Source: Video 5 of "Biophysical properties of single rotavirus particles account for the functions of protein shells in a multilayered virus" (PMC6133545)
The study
The authors use atomic force microscopy (AFM) in liquid to image, indent and repeatedly load single rotavirus particles with three, two or one protein shells, and ask how each shell contributes to the particle's mechanics.

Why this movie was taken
It is a mechanical fatigue test of one triple-layered particle (TLP, simian strain SA11-C4111; VP2 inside, VP6 in the middle, VP7 with VP4-derived spikes outside). The particle sits on graphite in TNC buffer, which contains 10 mM calcium chloride. The tip both images and loads it: every pixel of every scan is one push of 60–100 pN. There is no fluorescence; the picture is surface topography, and the colours are assumed to follow height (no colour key given). Left: rendered particle, with white arrows marking the profile line. Right: height along that line, in nm. 81 scans over about 180 min, roughly 2.2 min each; 1 pixel = 2.7 nm. No clock or scale bar is visible in the frames supplied; the first and last look alike, so the file may loop.

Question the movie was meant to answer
Do the shape, surface and height profile of a triple-layered particle change under repeated low-force loading, and if so, where and when?

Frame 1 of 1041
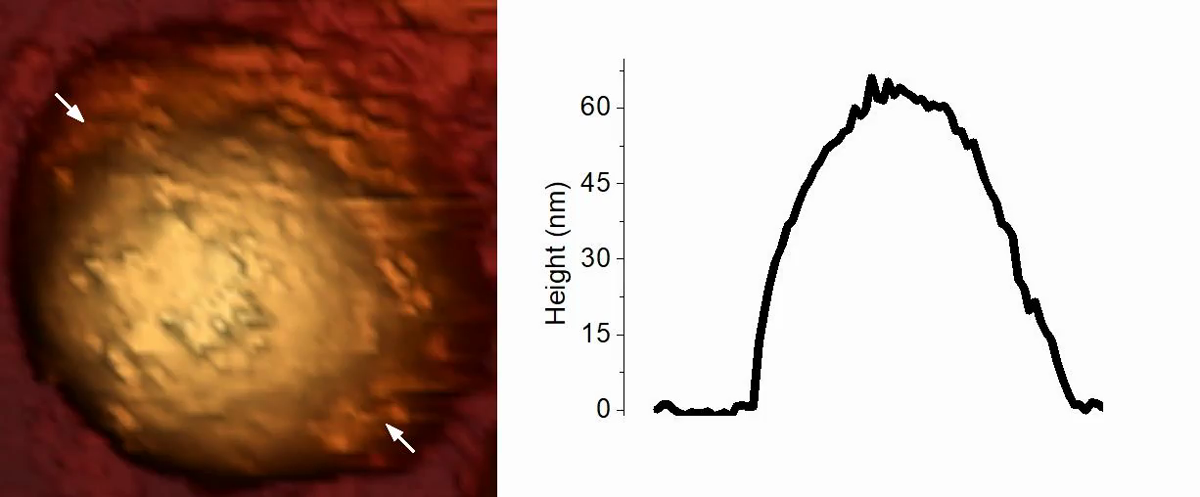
This is a single rotavirus particle, a double-stranded RNA genome carried inside three nested protein shells. From other work, VP2 forms the thin inner shell, VP6 trimers the thick middle one, and VP7 trimers the outer coat, which also clamps the VP4 spikes in place. Calcium ions bound between VP7 subunits hold each trimer together. During cell entry, calcium loss lets VP7 fall apart, releasing a double-layered particle that can transcribe. The 10 mM calcium here should keep the coat locked, so the experiment asks whether repeated small pushes, rather than calcium loss, can loosen its contacts.

At the start the particle stands as a continuous dome with no gap or collapsed region, and its crown reaches about 62–66 nm. That is below the roughly 75 nm known for the spike-free triple-layered diameter, probably because adsorption and tip force flatten it, or because the line misses the summit. Bumps a few nanometres high roughen the crown; they may be VP7 relief or bent spikes, but individual proteins cannot be assigned. One flank is steep and the other slopes with a small shoulder near 20 nm; tip broadening makes that asymmetry weak evidence of damage. The particle thus appears largely intact, giving the baseline for fatigue.

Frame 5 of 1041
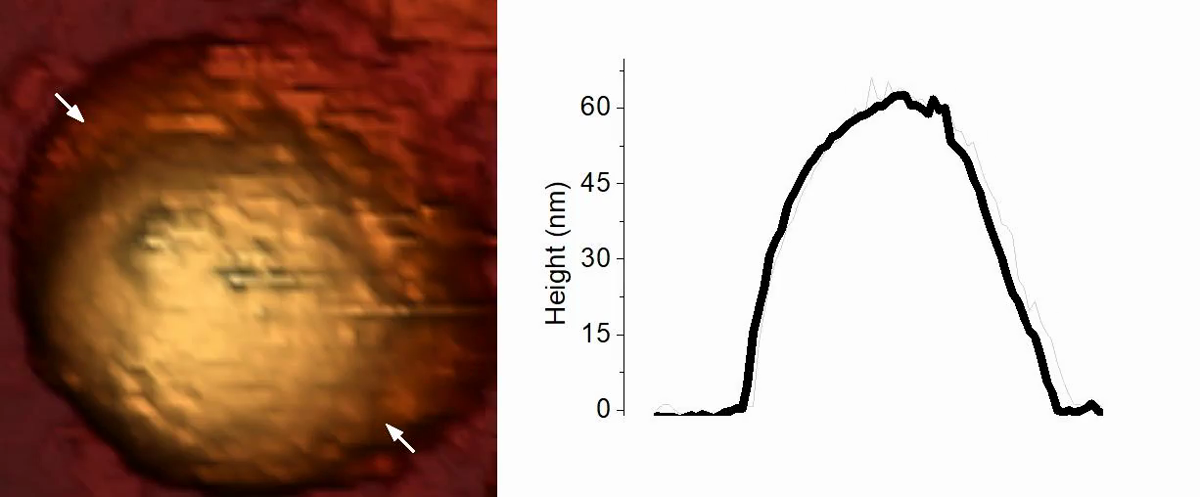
The triple-layered particle keeps its overall shape through what is probably one further scan, with its shells still carrying the load. The new profile peaks near 62 nm and its base is about 3% narrower. Both flanks move the same way, but the far one moves about twice as far. A small shift of the line or particle explains the shared part; the extra may be loose material lost from the lumpy far flank, or altered tip contact there.

The fine relief does change. The sharp bumps that reached 66 nm are gone, the near side of the crown is smoother, and an abrupt drop from about 60 to 53 nm now marks its far edge. A small dark, rough patch and scan-aligned streaks also appear on top. Flexible VP4 spikes pushed aside by the tip, or a few loosened surface proteins, could do this, but so could unstable tip contact. VP7 loss cannot be inferred from one scan; a defect should persist and grow. The shoulder near 20 nm has largely smoothed out, so it was probably not a fixed feature of the shell.

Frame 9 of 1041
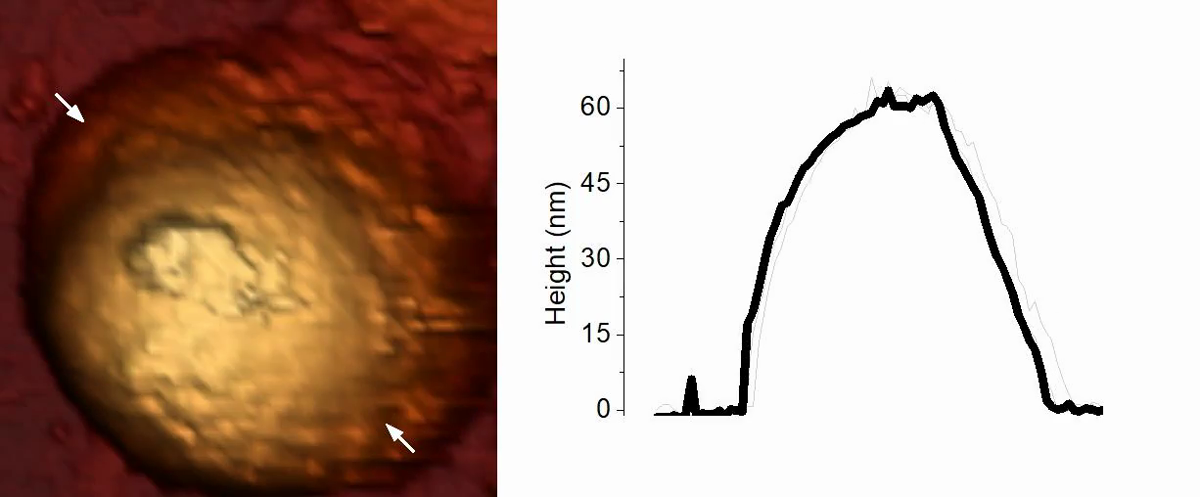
The outer surface at the summit seems to be changing locally while the shells beneath still hold the load. The two small rough spots seen earlier are now joined by one irregular, sharp-edged outline, enclosing a patch that appears slightly raised. Its recurrence at the same place, and its growth, in what is probably the next scan favour a real surface change over a passing tip glitch. Loosened VP7 or displaced VP4 spikes could produce such a boundary, as could adsorbed material or strong tip–surface adhesion at the crown, so loss of VP7 is not shown.

The particle remains 60–63 nm high with nearly the same base, so it has neither collapsed nor lost a shell along this line. The abrupt drop at the far edge of the crown has gone, so that step was probably transient. A 6 nm peak on the graphite beside the particle might be shed protein, but debris or a tip jump is equally possible.

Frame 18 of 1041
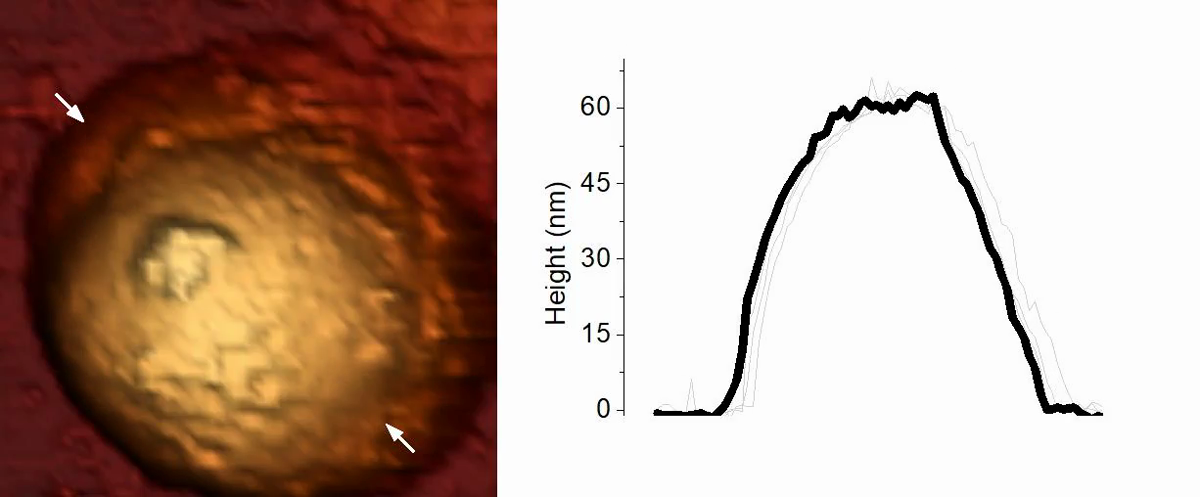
The triple-layered particle still carries the load without progressive damage, and its disturbed summit patch has contracted rather than spread. In what is probably one new scan, the irregular outline has withdrawn to a smaller raised spot with a dark rim, at the end of the crown where it was first seen, while faint step-like relief appears elsewhere on top. A hole left by lost VP7 should not refill, so the shrinkage weakens my earlier case for a growing surface change. Flexible VP4 spikes, loosely held protein or tip adhesion at the summit would better explain a patch that persists in place but changes shape.

The crown remains at about 60–62 nm, now a flatter, rippled plateau, so the shells show no thinning along this line. The near flank meets the graphite through a gentler foot, perhaps adsorbed protein or altered tip contact. The 6 nm peak beside the particle has vanished, so it offers no evidence of shed coat protein.

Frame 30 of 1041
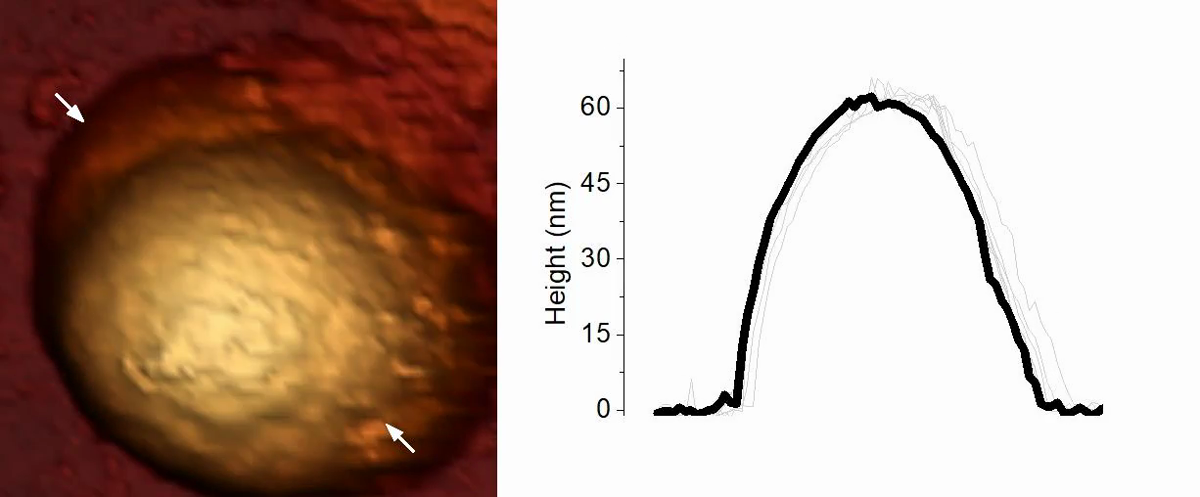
The particle loses its long-lived summit patch while still bearing the load without a clear drop in its peak. The rough, dark-rimmed patch persists, changing shape, through what are probably two more scans, the first of which also shows a bump reaching about 66 nm on the crown. The patch then disappears abruptly, leaving a smoother, finely bumpy crown, so my earlier note of shrinkage caught fluctuation rather than a healing trend.

In the same scan, the flat crown becomes a rounded dome. Its peak stays near 62 nm, but the far shoulder falls by about 6 nm, from 61–62 to 55–56 nm. The far flank draws in while the near flank stays put, so the particle is about 5% narrower at mid-height. Loosely held spike or coat protein swept away by the tip could account for both the patch and the narrowing, although a 6 nm drop is more than VP7 alone should give. The simultaneous change across the whole crown also fits a slight roll on the graphite or a changed tip. Loss of material would be better supported if the narrower shape persists.

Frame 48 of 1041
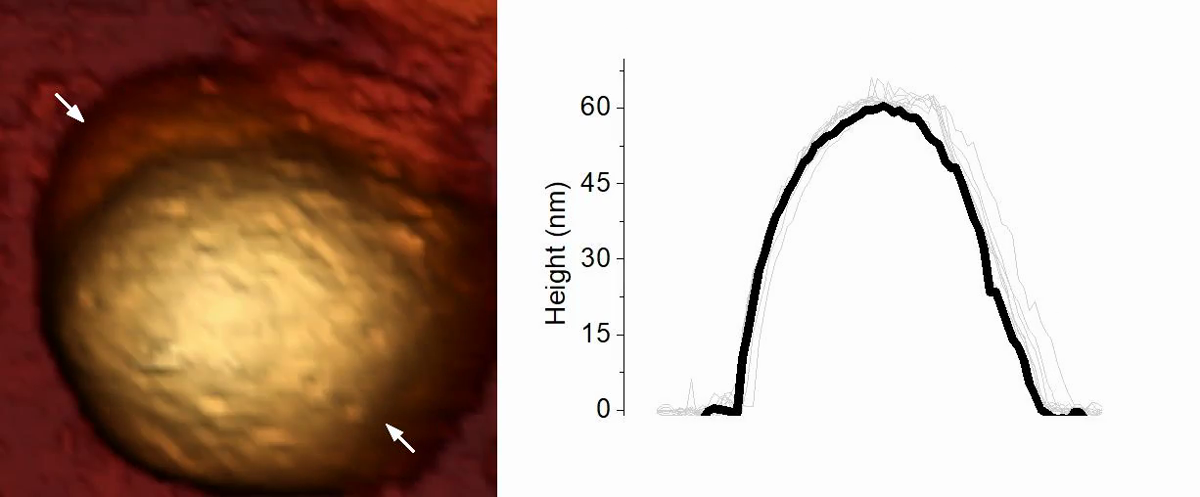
The triple-layered particle takes what are probably five more scans, about 11 minutes of pushing, with its shells still holding. Its peak slips from about 62 to 60.5 nm, but it has been near 60 nm before, so this is not yet thinning. The base width is unchanged, and the lower far shoulder largely persists without a matching drop at the summit, which favours a shift or changed tip contact over shell loss.

The clearest change is on the flank beyond the far end of the profile line. Its lumps become streaks along the scan direction, then mostly disappear, leaving a smoother, rounder outline. The tip was probably dragging loosely held spikes or adsorbed protein, though altered side contact could look the same. My earlier elongated dome was therefore probably partly this flank material. A jagged edge also opens near the crown and is gone a scan later, too brief for a stable hole where VP7 was lost.

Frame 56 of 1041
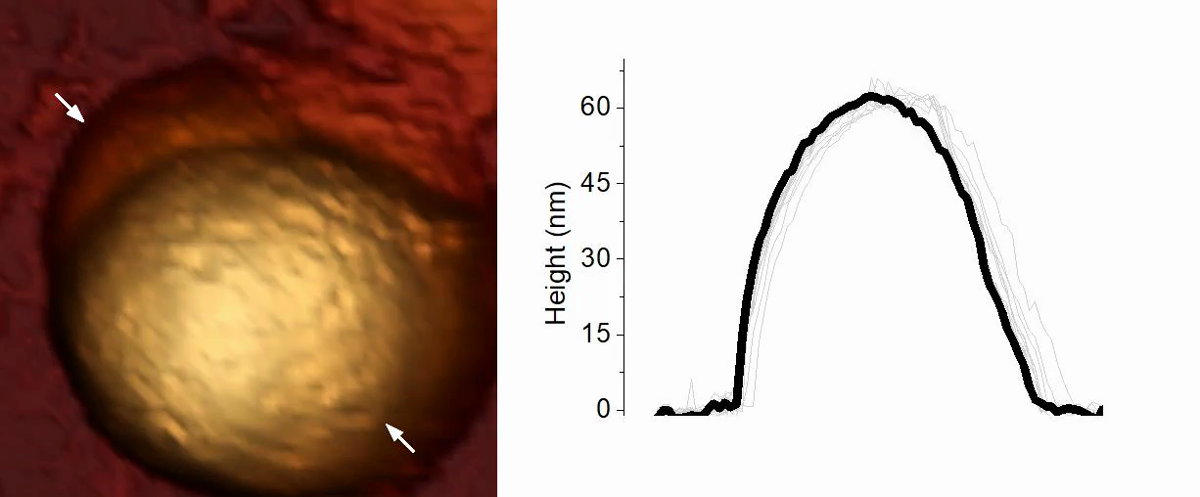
The triple-layered particle recovers the little height it seemed to have lost, so its shells have not been permanently compacted. Through what are probably two more scans, about 4 minutes, the peak climbs from about 60.5 to 61.5 and then 62.5 nm, back within its usual range. Loss of a protein layer should not reverse, so the earlier dip was probably scan-to-scan variation or a line passing slightly off the summit. Height alone does not report how stiff or elastic the shells are.

The near flank swells outward while the far flank pulls in slightly, with nearly the same base width. This fits a slight shift or roll on the graphite, or a changed tip contact, and keeps the lowered far shoulder from counting as shell loss. A small rough spot beside the summit shrinks and then disappears, and the ledge near 24 nm on the far flank smooths out. Neither behaves like a lasting gap in the VP7 coat; mobile spikes or unstable tip contact remain likelier.

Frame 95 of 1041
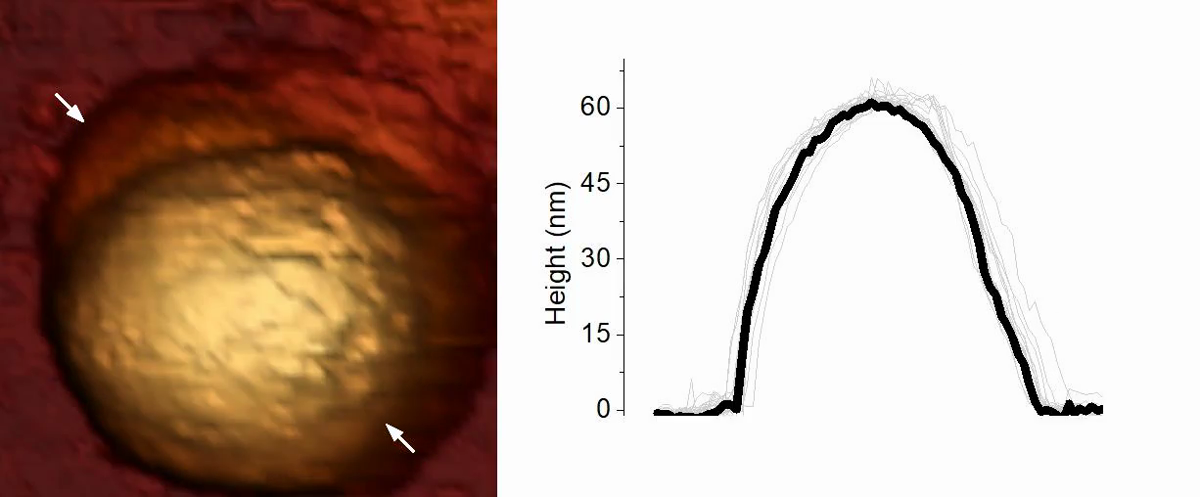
The triple-layered particle takes probably about nine more scans, roughly 20 minutes of pushing, without losing a shell, though its outer surface becomes more disturbed at the end. The peak first stays at about 62–63 nm, then jumps between about 63.5 and 61 nm in successive scans. Shells cannot wear and regrow in two minutes, so differences of about 2.5 nm are the scatter of this measurement rather than fatigue. Both flanks move a few nanometres the same way along the profile line and then come back, with the base width nearly constant. A change this well shared is positional, from drift or placement of the line, more than a bulge of one side.

The crown first stays finely bumpy and intact. Short notches then appear, give way to a small ring-like mark elsewhere, and finally a jagged, ledge-like edge borders the summit. Such wandering marks suggest displaced spikes, loosely held protein or tip adhesion. Loosened VP7 trimers remain possible, but the profile shows no matching step; a VP7 gap should persist in place.

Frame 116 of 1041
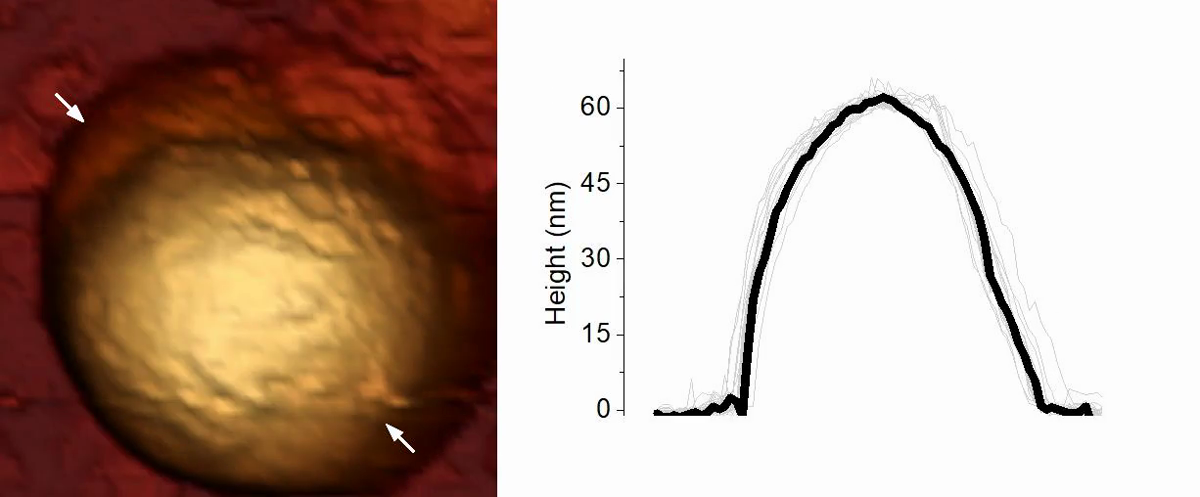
The triple-layered particle takes probably five more scans, about 11 minutes of pushing, with no cumulative damage. Its peak stays between about 60.5 and 62 nm and ends near the top of that range, with a nearly constant base, so no shell has been lost along this line. The jagged edge beside the summit is gone by the next scan and the crown returns to fine bumps, which argues against a lasting VP7 gap there. Short ledges reappear on another part of the crown at the end, but they are only one scan old.

A small lump near the far end of the profile line recurs in most scans, changing shape. It could be a bent VP4 spike or adhering protein, held well enough to survive repeated contact.

The far flank's slope break at 24–27 nm also recurs, so it did not smooth out for good as I suggested. Lying just below mid-height, where the tip cannot follow the undercut shell, it probably reflects tip shape rather than a protein layer.

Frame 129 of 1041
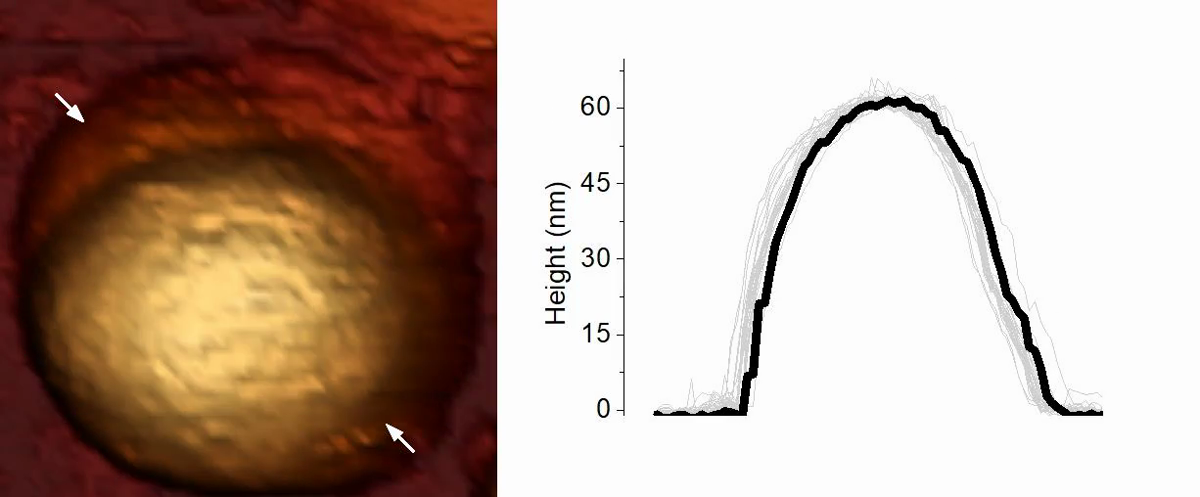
The triple-layered particle takes probably three more scans, about 7 minutes of pushing, with no sign that its shells are wearing through. The peak stays at about 62 nm, then 61.5 nm, and the base is about as wide as before. At the end, both flanks sit further along the profile line by a few nanometres, while the outline moves sideways in the field. Features of the graphite beside the particle move by nearly the same amount, so the particle has kept its place on the surface and the field has drifted; it has neither slid nor been compressed.

The short ledges on the crown are gone by the next scan, so they were not a lasting VP7 gap. Other short ledges and a small raised block on the near side of the crown later roughen the summit, probably mobile spikes, loosely held protein or uneven tip adhesion. The lump near the far end of the line fades, and small bumps return close to its place. My suggestion that it was firmly held is therefore less secure.

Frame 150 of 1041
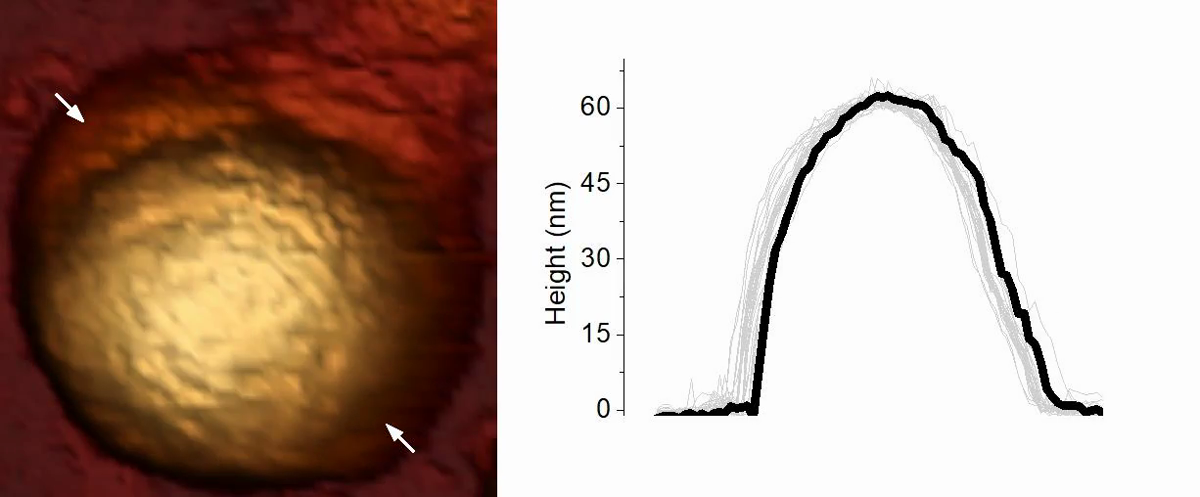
The triple-layered particle takes probably four more scans, about 9 minutes of pushing, and its shells still show no fatigue. Its peak stays between about 62 and 62.5 nm. The shift along the profile line persists in every scan and moves both flanks together. That shift, which began as drift shared with the graphite, is why the far shoulder, low earlier, now sits as far out as at the start. The mid-height width has not been regained and remains about 6% below its opening value, so the early narrowing was lasting.

The raised block on the crown is gone by the next scan. A bump with a shallow furrow then appears and fades, and the newest scan shows coarser, slanting ridges, with brighter relief along the near side of the crown. These could be VP7 relief or bent spikes resolved by a changed tip contact; one scan cannot show loosening. A 7 nm spike on the graphite also lasts one scan, too brief to count as shed protein. The far flank's breaks near 27 and 19 nm keep recurring, which still fits tip shape.

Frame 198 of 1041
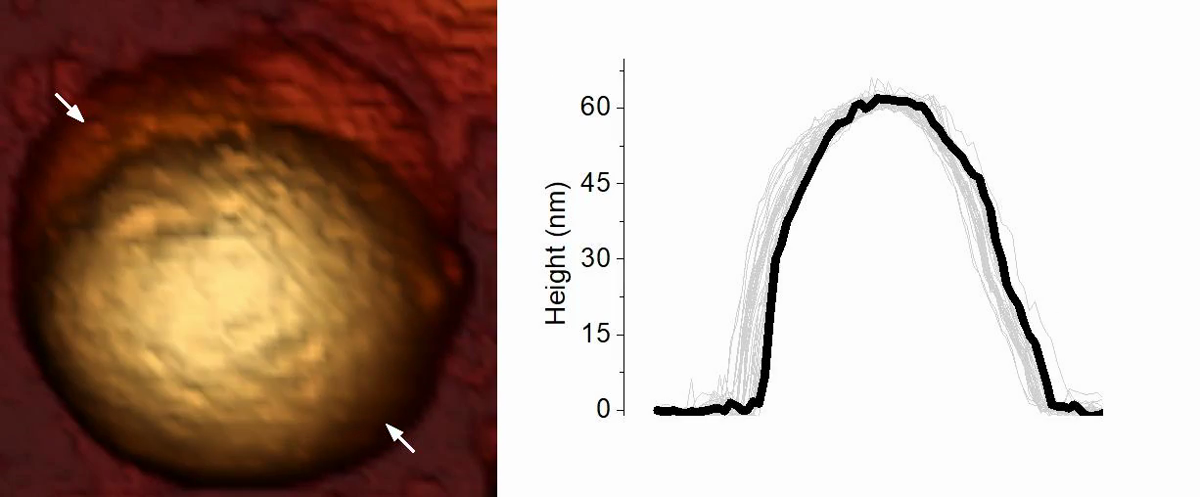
The triple-layered particle carries about eleven more scans of pushing, some 24 minutes, without measurable thinning. Its peak dips to about 61 nm and returns to 62 nm, within its usual scatter, so no shell has been lost along the line. The base narrows by about 2–3%, with the near flank drawing inward and the far foot hardly moving. A slight roll or changed tip contact could do this, as could loss of loose material low on the side.

What is new is persistence. On the near side of the crown, a raised block with a dark inner edge is visible in nearly every scan, changing in detail but keeping its place. Loosened VP7 or displaced spikes held at one site could look like this; the edge runs partly along the scan direction, so tip adhesion is also possible. A small bump low on the flank, well away from the line, stays through about seven scans; a second one joins it outside, making the outline pointed there. A bent VP4 spike or adhering protein could be held at this site, though a tip-shape change could also produce it. On the near crown a 1–2 nm notch recurs in the last three traces, too shallow to show loss of VP7.

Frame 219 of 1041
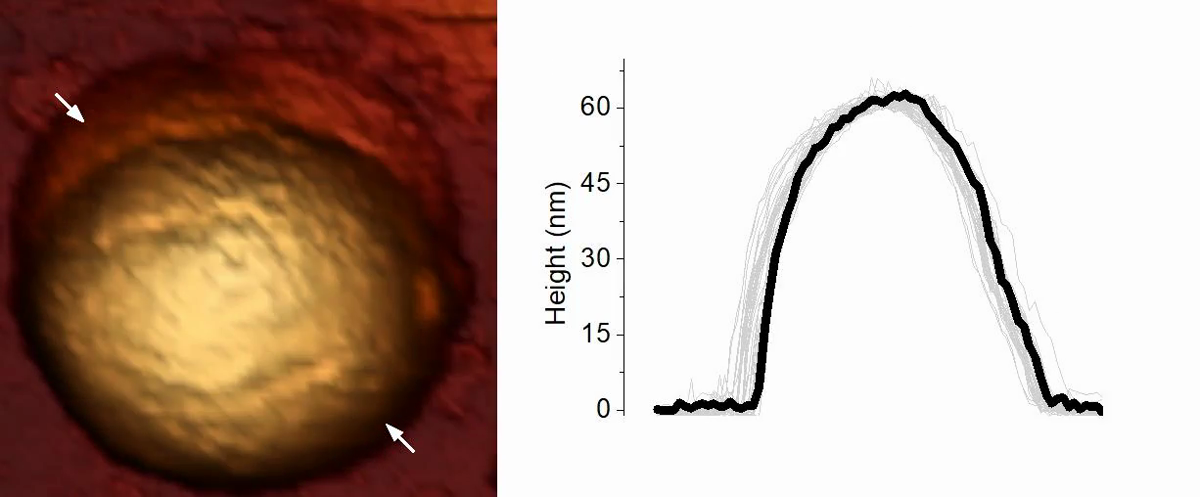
The triple-layered particle takes probably six more scans, about 13 minutes of pushing, and its shells still do not yield. Its peak varies between about 61.5 and 63 nm and ends at the upper end, while the base keeps nearly the same width. The near shoulder fills out again by a few nanometres and the highest point moves toward the far side. Lost coat protein would not refill it, so a slight roll or changed tip contact remains likelier.

The shallow near-crown notch is absent from the last four traces, so it was a weaker candidate for VP7 disturbance than I suggested. A ledge with raised material along one side of the summit recurs in every scan, changing shape and sharpest midway. It could be displaced spikes or locally loosened VP7, but no matching deep step crosses the profile. The flank bump also stays in place, while the pointed outline beside it becomes blunter. That favours a bound spike or adhering protein there, though a repeated tip artefact is not excluded.

